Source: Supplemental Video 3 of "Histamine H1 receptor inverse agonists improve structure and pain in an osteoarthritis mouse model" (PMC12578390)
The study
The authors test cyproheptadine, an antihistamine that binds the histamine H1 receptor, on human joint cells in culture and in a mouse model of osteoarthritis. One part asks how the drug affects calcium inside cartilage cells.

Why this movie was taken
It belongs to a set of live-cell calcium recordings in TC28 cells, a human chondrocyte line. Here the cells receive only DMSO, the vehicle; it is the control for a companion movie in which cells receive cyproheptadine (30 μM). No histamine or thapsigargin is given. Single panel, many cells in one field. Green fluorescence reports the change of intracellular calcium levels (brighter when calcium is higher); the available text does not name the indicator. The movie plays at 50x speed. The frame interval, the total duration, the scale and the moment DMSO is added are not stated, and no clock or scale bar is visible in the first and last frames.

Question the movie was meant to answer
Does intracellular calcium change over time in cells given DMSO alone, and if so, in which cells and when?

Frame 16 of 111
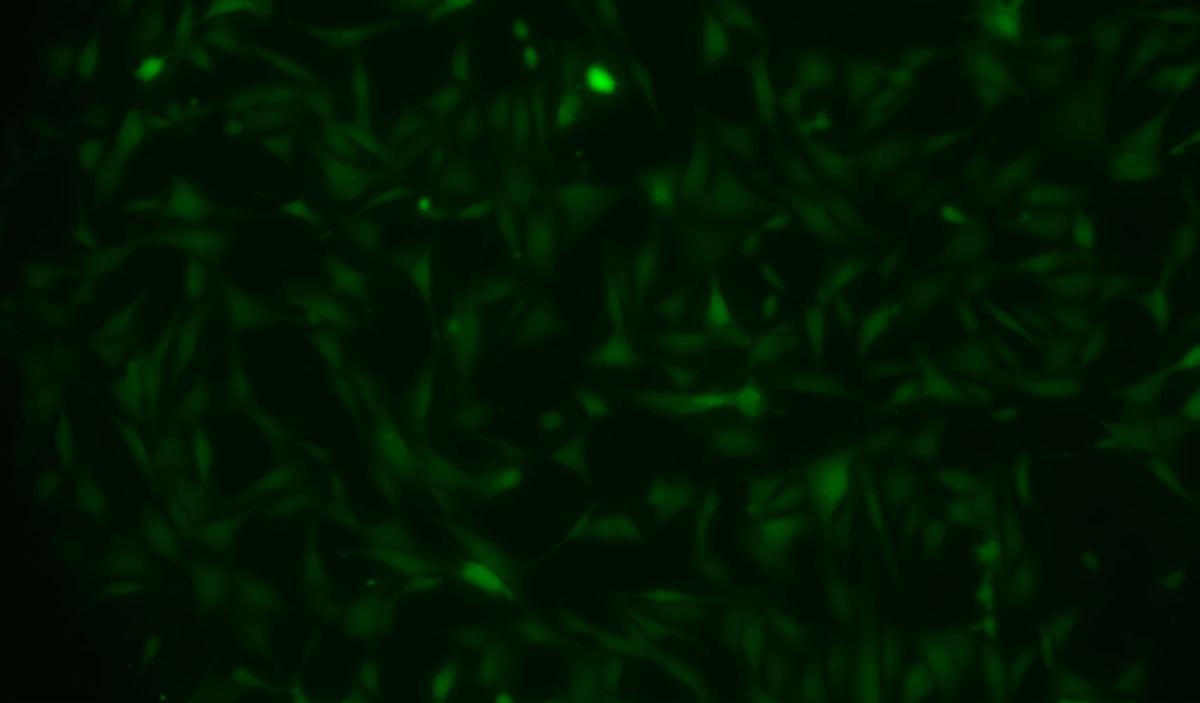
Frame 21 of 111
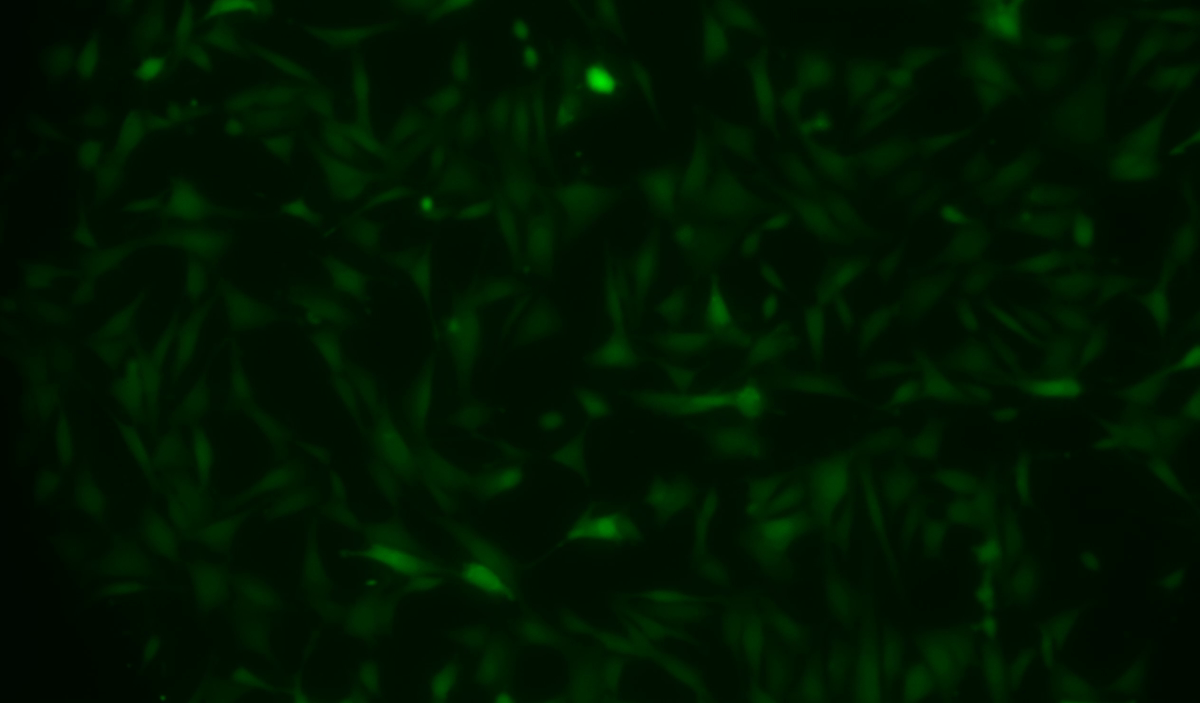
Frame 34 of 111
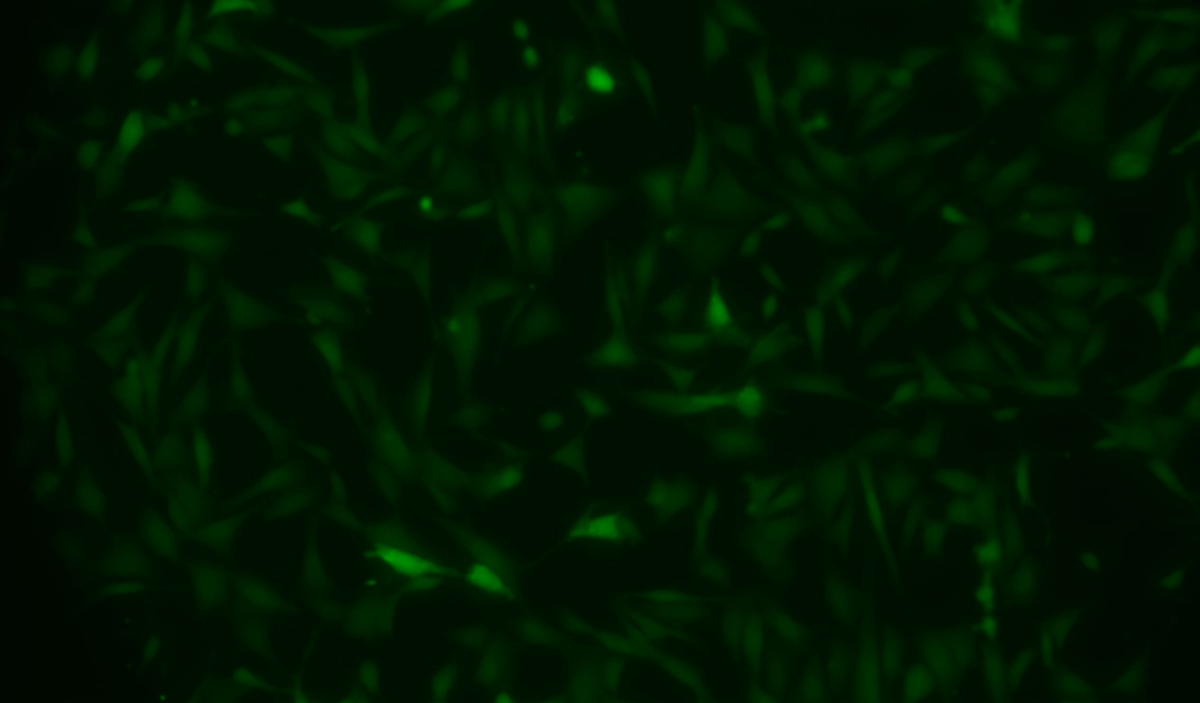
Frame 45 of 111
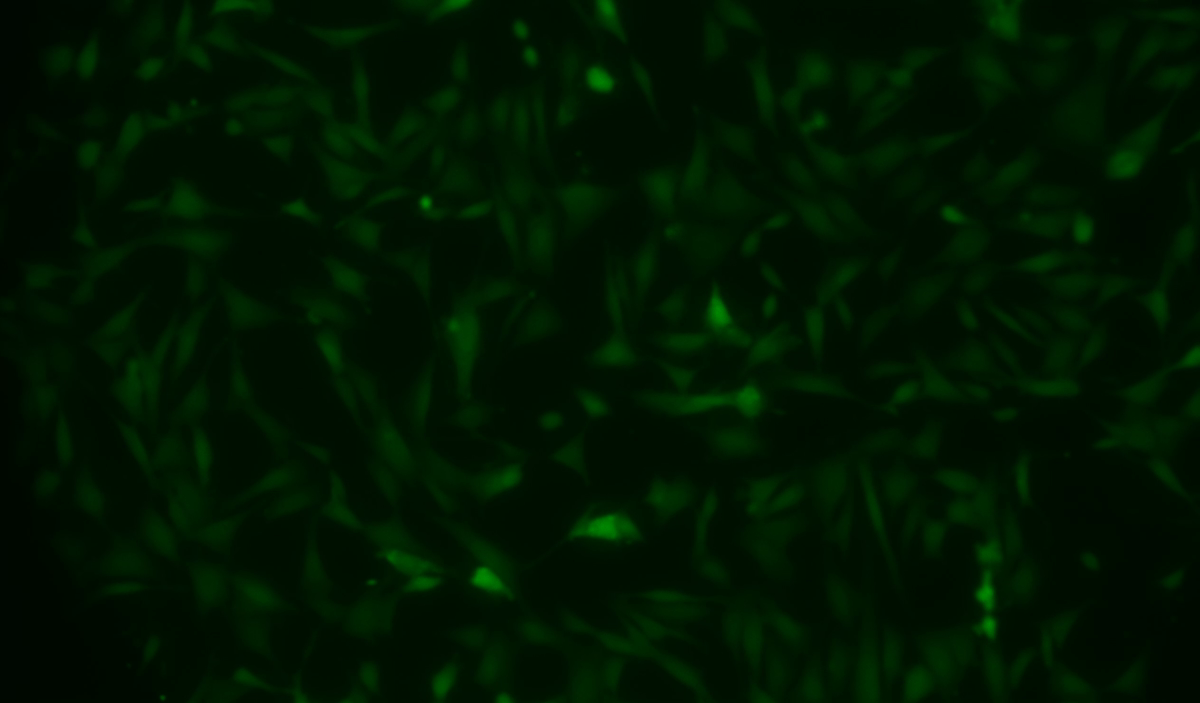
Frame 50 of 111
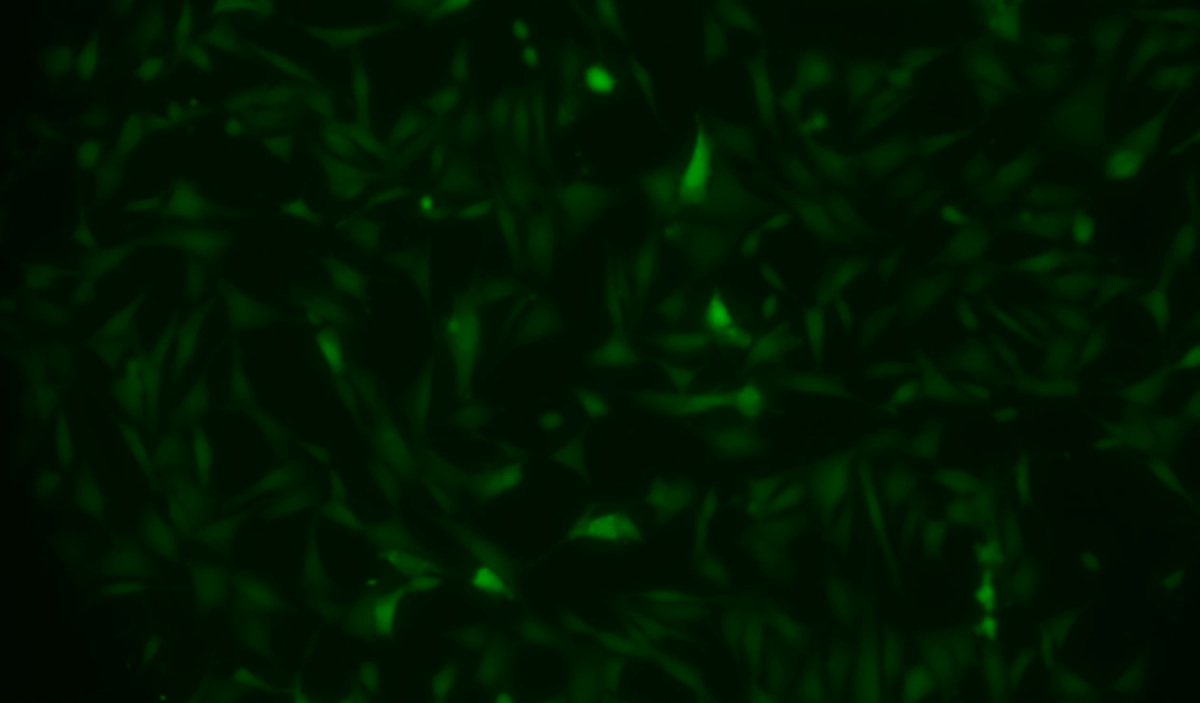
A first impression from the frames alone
A vehicle-treated chondrocyte holds high calcium with stepwise increases, then retracts and loses its diffuse indicator signal, leaving a beaded outline. Seen: the rise begins at about 8-9, before the probable vehicle addition. The cell stays bright, steps up near 33-34 and is brightest near 50. Its tip retracts from about 48, the signal becomes patchy by 58, and by 70 only a thin broken outline with bright points remains and does not rebrighten. Established: prolonged calcium overload can precede membrane failure, and a leaky membrane admits calcium and releases small cytosolic dyes. Inference: this is probably a single-cell death sequence with a long calcium plateau. The late dimming should not be scored as recovery. The early onset argues against DMSO as the trigger, but addition time is only inferred.

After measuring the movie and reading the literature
One control cartilage cell signals, shrinks, goes hollow
In the vehicle control movie, one cartilage cell (the only full case of 26 signalling cells measured) stayed high in calcium for about two minutes, pulled in its tip and faded to a hollow outline, which may be the death of that cell but was not tested with a death marker.

The reader's description holds, for one cell of 26 signalling cells measured in this movie. Death does not follow from it. No membrane or viability marker was recorded, and the only test of total dye loss that the movie allows failed: signal over the cell's peak mask ends at 0.97 of rest, and 12 of the 26 cells end lower.

What is seen: the cell starts to brighten between frames 7 and 9, peaks at 12-13, stays on an uneven plateau, and steps up at 33-34, 41-43 and 46-48. It then decays with a time constant of 9.4 frames and does not rise again. Its tip retreats before frame 48 while the cell is still brightening, so dimming cannot explain that part; after 50 it can contribute. A beaded ring is visible from 70 and is nearly static from about 80. The centre ends at 45-54% of rest, against a field median of 92%, while points on the ring stay near rest.

The supplement gives one frame per 3 s and a 30 s baseline. Onset is therefore at about 21 s, before addition; Fig. 6G places its arrow at about 30 s and the histamine companion responds at frames 12-13. DMSO did not start this event. Cause is otherwise untested.

Membrane failure with escape of soluble dye fits the hollow centre, and I give injury or death about 50%. A living cell that contracts while calcium recovers remains a serious rival. Texture is not unique: 4 of 26 cells more than double it, and (712,245) does so by a larger factor. A neighbour that looks filled has a similar share of pixels below rest, 37% against 33%.

A plateau does not predict hollowing here. Of 8 cells above half-peak for at least 27 frames, one went hollow; five others viewed stayed filled, two were not viewed, and several were still bright at the end. The full sequence was found in 0 of 5 other movies by a limited screen.

The paper plots only averages for this experiment (Fig. 6G) and its calcium passages do not mention single-cell death. The same order, with permeability dyes, is published for HeLa cells attacked by bacteria (PMC11633230). What is left is one unmarked case in a chondrocyte line, and a caution: a late fall in signal alone should not be scored as recovery, or as death, without a viability dye.

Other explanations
1) Living cell: calcium recovers while the cell contracts, showing organelle-held dye; about 32%. For: total mask signal near rest; contraction with high calcium is common here; (400,560) also has 37% of territory pixels below 0.7 of rest against 33% in the focal cell, although it looks filled; (707,248) gains a faint rim after a short transient. Against: hollow centre, static remnant, no later signal.
2) Detachment, focus change or another structure uncovered; about 15%. For: one widefield plane. Against: the remnant is sharp and whole-field drift is under 0.3 px; a local change of height is not excluded.
3) Encoding or display artefact; about 2%.
4) DMSO as the starter; about 1%, since onset comes first. A contribution to later steps (33-34, 41-43, 46-48) is untested.
Illumination or handling stress is a possible cause under the leading explanation, untested. The field mean creeps up before addition (21.7 to about 22.8 by frame 11), as in the other movies, which is compatible with it but not specific.

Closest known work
Nearest opened: PMC11633230 (passages). HeLa cells given a bacterial effector show sustained Fluo-4 rise, blebbing, permeabilisation, and integrity loss seen as falling Fluo-4. Same order; differs in cell type, trigger, slower time scale and use of permeability dyes. What is left as new: only one unmarked example in a chondrocyte line without drug-triggered onset.
PMC8421388 (passages): death indicators based on irreversible calcium and membrane integrity loss, with later fluorescence loss, in neurons. Same principle; different sensor, cells, time scale.
PMC7771078 (passages): laser-ablated cardiomyocyte gradually loses Fluo-4 signal; injury imposed.
PMC6296079 (abstract opening only): TRPA1, calcium overload and apoptosis in rat chondrocytes.
Lead not opened: Knight, Roberts, Lee, Bader, 'Live cell imaging using confocal microscopy induces intracellular calcium transients...', seen in the reference list of PMC11567556 (passages). From memory it concerns chondrocytes and cell death, which would make this more ordinary; not found by search.

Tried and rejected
Screen for peak above 1.7x then end below 0.8 of field-normalised rest: 4 hits in this movie, the focal cell with the mildest fall of the four (0.72; others 0.40, 0.57, 0.65), 0 in Video 2, and many in Videos 1 and 5 where the field itself rose. It mixes bright cells returning to rest and moving debris, so it is not a death count.
Texture screen: mostly moving bright debris; focal cell fifth.
Total dye loss: not supported (0.97; 1.37 in a check, contaminated).
My earlier claim of the largest final texture was wrong and is withdrawn.
Comparison positions in a check (B, C, D) and H2 in a check were misplaced and are not used.
Uniform photobleaching does not explain a hole in one cell.

